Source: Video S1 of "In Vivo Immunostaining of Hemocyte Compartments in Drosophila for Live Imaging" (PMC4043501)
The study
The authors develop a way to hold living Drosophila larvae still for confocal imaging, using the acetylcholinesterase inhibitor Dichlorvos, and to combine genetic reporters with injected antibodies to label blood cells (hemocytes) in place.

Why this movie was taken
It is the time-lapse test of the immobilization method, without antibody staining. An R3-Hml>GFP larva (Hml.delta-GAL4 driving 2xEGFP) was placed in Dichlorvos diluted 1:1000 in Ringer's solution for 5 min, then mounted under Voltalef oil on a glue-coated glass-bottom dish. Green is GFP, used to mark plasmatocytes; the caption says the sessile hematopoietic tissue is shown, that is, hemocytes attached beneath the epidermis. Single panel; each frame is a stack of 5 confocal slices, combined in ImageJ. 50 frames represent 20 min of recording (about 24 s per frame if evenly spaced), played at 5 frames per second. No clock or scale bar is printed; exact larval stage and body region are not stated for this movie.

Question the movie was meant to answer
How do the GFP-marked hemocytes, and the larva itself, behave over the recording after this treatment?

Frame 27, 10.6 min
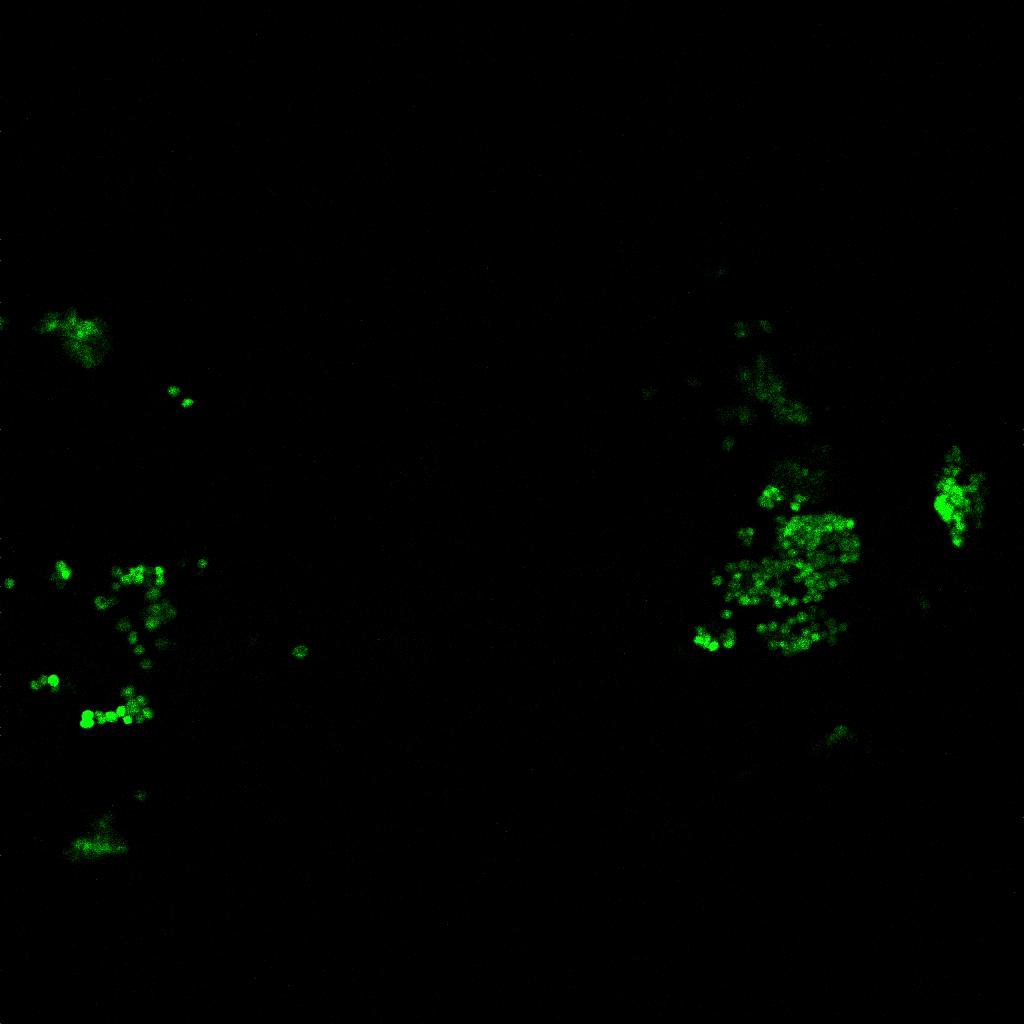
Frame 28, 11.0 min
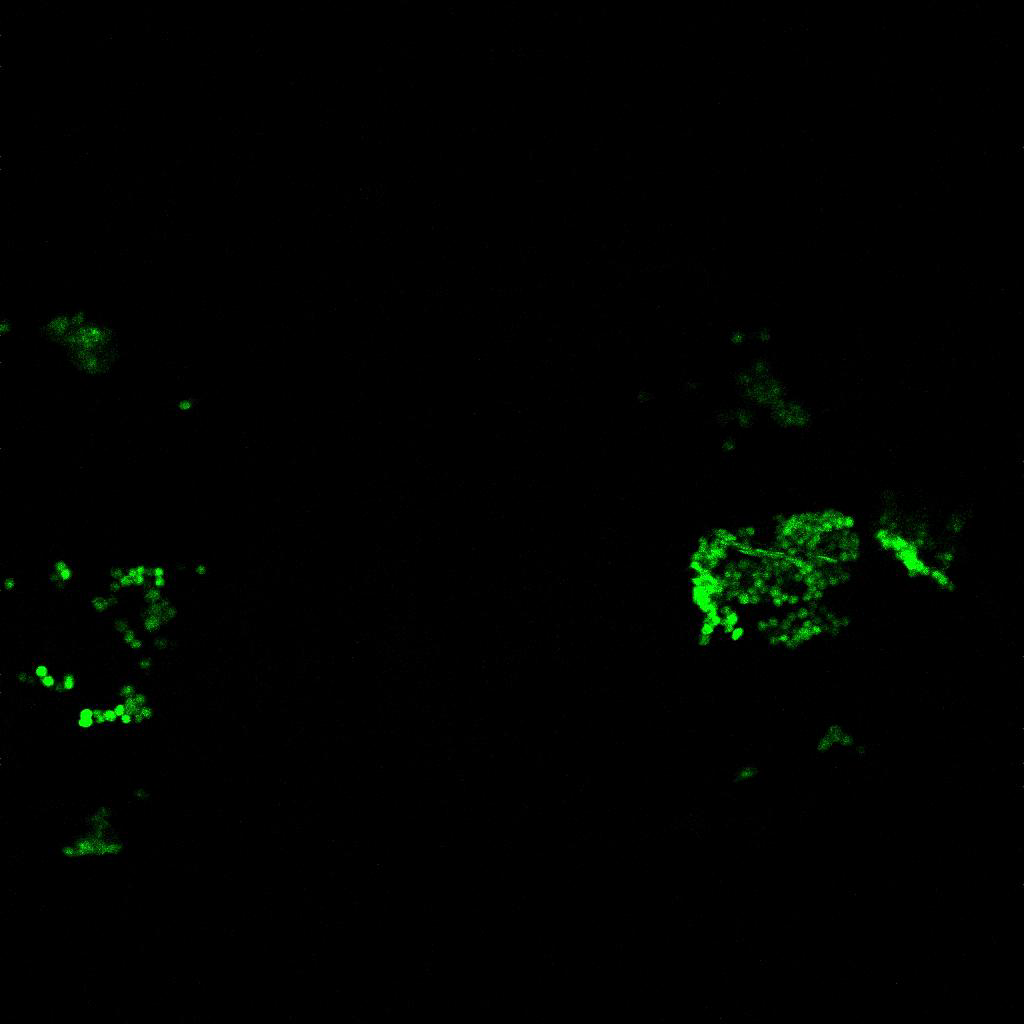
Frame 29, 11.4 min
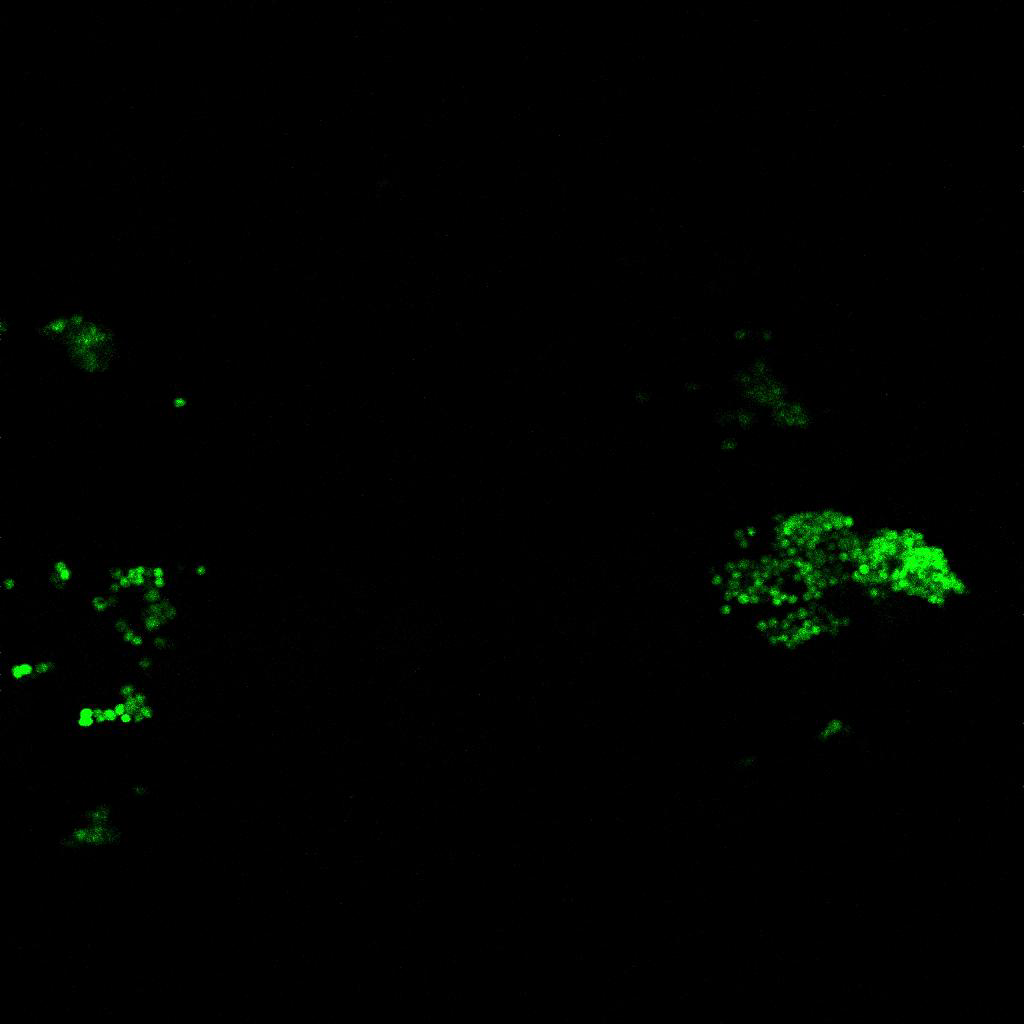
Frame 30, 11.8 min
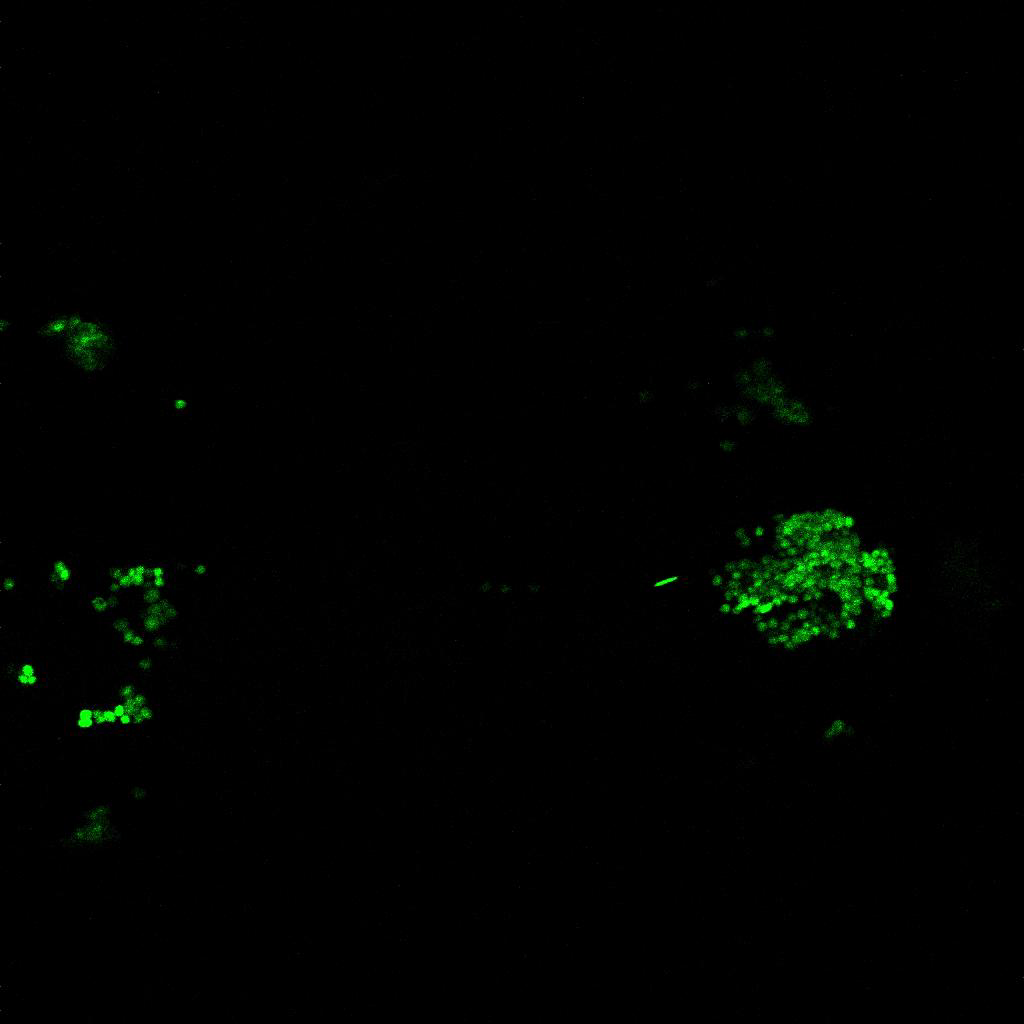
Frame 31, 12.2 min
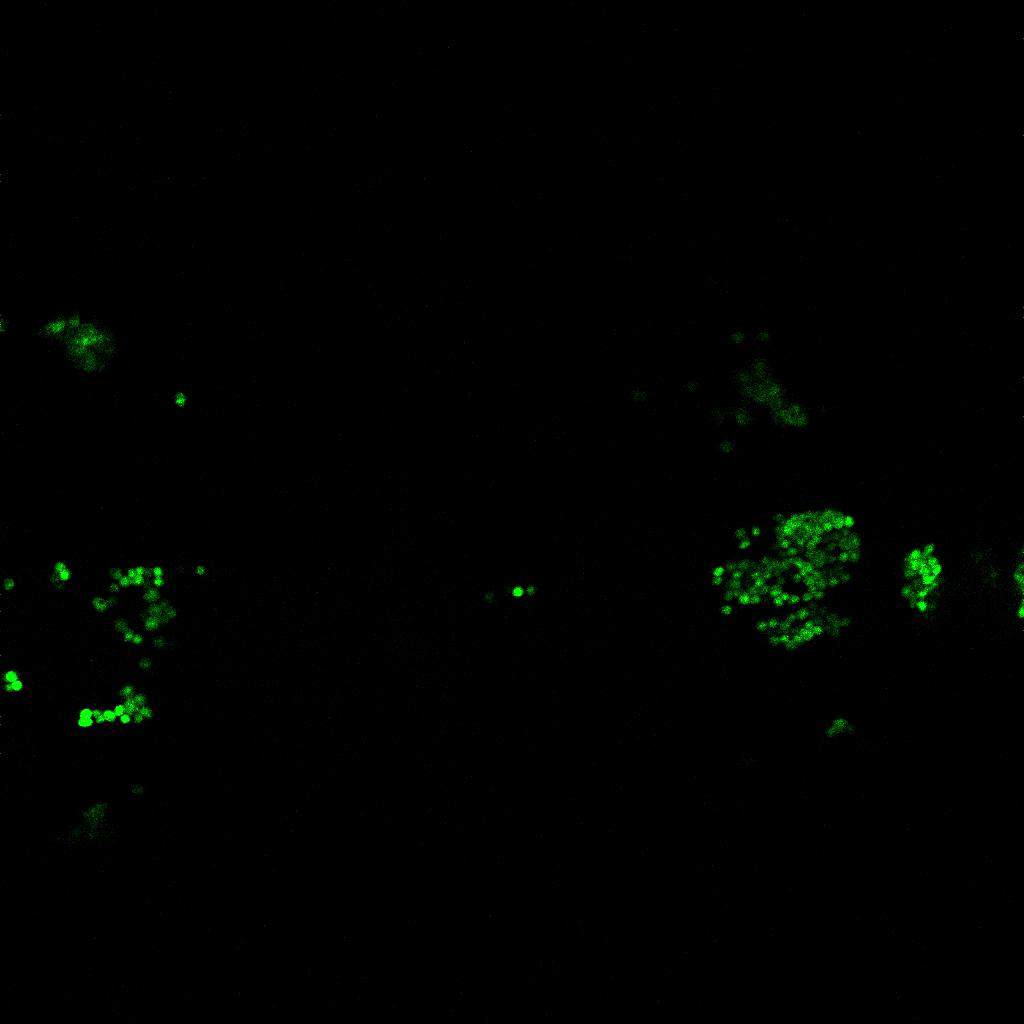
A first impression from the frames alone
Dozens of plasmatocytes travel as compact, reshaping batches rather than as dispersed single cells. Seen: a compact mass appears at 10.6 min. It is followed in successive frames by an oblique band plus an arc on the opposite side (11.0), a packed round mass touching the patch (11.4), an overlay with an edge arc (11.8) and a clump several diameters away (12.2); all are gone at 12.7. Known: new expression or division cannot do this in 24 s. Inference: circulating hemocytes are expected mostly as single cells, so a coherent batch suggests a detached sessile cluster, an aggregate, or cells attached to an internal organ that slides into the imaged depth and out again. The alternation of sides suggests back-and-forth transport rather than one passage. The background does not explain why so many cells stay together, and the notes do not choose between free aggregate and organ-borne cells.

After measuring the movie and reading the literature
A clump of blood cells briefly drifts past
Once in this 20-minute film of a chemically stilled fly larva, a crowded group of roughly 15 to 30 blood cells appears as the body twitches, looks different in each of five frames, and is gone two minutes later, while the anchored cell patch stays almost untouched.

Larval blood cells in Drosophila either sit under the skin in segmental patches or float in the hemolymph. In this larva, once in 20 minutes, a crowded mass of GFP-positive cells enters the field at 10.6 min, looks different in each of five frames, and is absent at 12.7 min. A small remnant returns at 13.1 min. Transient area rises from 913 px in frame 26 to 4323-6542 px in frames 27-30 and is 474 px in frame 32. I resolve 13-28 new peaks per frame; packing makes this too low and repeated exposure across five merged slices may make it too high.

What cannot be tested comes first. The slices are merged, so depth is unknown; there is no organ label; frames are 24 s apart. I asked whether the same arrangement of cells recurs in successive masses. It does not: best matches are 0.30-0.53, against 0.68 for patch cells known to be the same and 0.26-0.36 for unrelated patches. 'Travel as a batch' therefore remains an inference, and a dense flow of independent cells stays open.

Three things are seen. The mass arrives with the largest segment shortening up to that time, whichever regions are used (rank 1-3 of 47 steps). But frames 38 and 43 had comparable contractions and no batch, and contraction does not correlate with mobile cells overall (rho 0.08, p 0.59), so one coincidence does not establish cause. The imaged patch is not the source: 1-2 of 56 reference cells are lost, in a test that flags about 14 of 20 erased cells. A small loose clump beside it does vanish after frame 28. Finally, cells in frames 29-31 are nearly round, as in the sessile patch, while nearby streaks point opposite ways; yet the frame 28 band is as stretched as a streak, and frame 27 and the frame 28 arc are intermediate.

I favour a loose, deformable group from outside the patch (about 60%), over cells on a sliding organ (about 20%) or a burst of single cells (about 15%).

The paper reports normal circulation and minor larval movements in this very video, but no batch. Its Fig S1 shows small clusters among bled hemocytes. Mechanical release and hemocyte self-adhesion are published. Video S2 shows no event, but has almost no mobile cells, so it is a weak control. One event in one poisoned, handled larva: real, modest, and of a known kind.

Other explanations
1. Cells on an internal organ sliding through the focal depth, about 20%. For: haze near the mass or midline in f27, f28, f30, f31, f33, f34; contraction at onset; remnant in f33. Against: the masses do not match rigidly, split, and occur with fast single-cell streaks; no organ outline seen. A tilting or deforming organ imaged at changing depth could also fail the rigid match, so not excluded.
2. A dense burst of unrelated single cells, compounded by summing slices, about 15%. For: no preserved arrangement, streaks, an f28 band as stretched as a streak (2.05 against 2.29), possible multiple exposures. Against: nearly round, touching cells in compact outlines in f29-31, whereas passing cells elsewhere are isolated dots or streaks.
3. Detachment of the imaged patch, below 3%: 1-2 of 56 peaks lost, with erased-cell control.
4. Splice, display or focus artefact, below 2%: static cells stay registered and only new objects are added. The dim last frame occurs in both movies and is a separate matter.
5. One batch shuttling back and forth: opposite streaks show movement both ways, but frame-to-frame identity is not shown.

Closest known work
Nearest: PMC5537569 (opened at passages). Resident larval hemocytes are mobilized by mechanical disturbance and re-adhere in 30-45 min; released cells show cluster formation and self-adhesion ex vivo; the terminal segment holds compact clusters. Same: mechanical release and clustering. Left as new: a single in vivo sighting of a crowded mobile group; its cohesion is unproved.
PMC4357286 (opened at passages): rolling larvae detaches sessile cells into circulation and they gradually aggregate again; bled samples were filtered to exclude aggregates. No moving batch in the passages read.
PMC4965076 (opened at passages): hemocyte aggregates after ird1 silencing; different genotype and cause.
PMC4359741 (opened at passages): Eater needed for sessile attachment; no batch.
PMC5027632 and PMC7688319, opened at passages: hemocytes attached to insect circulatory structures, not travelling groups.
PMC3863427 (opened, one passage returned): ecdysone-activated motility; different process.
PMC6121077: search opening only.

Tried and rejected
Same group followed by rigid constellation match: not shown, 0.30-0.53 against 0.68 positive and 0.26-0.36 negative. Contraction as a general predictor: rejected, rho 0.08, p 0.59; f38 and f43 had no batch. Source in the imaged patch: rejected, with erased-cell control. Splice or defocus: rejected. Repeat in S2: none. Frame 31's two pieces as one mass seen twice: not testable, one is cut by the edge. Speeds in micrometres: not possible without scale bar or line rate. S2 red channel gave no transients and that script stopped there. Frame 26 single-cell calibration hit an empty spot and was discarded.

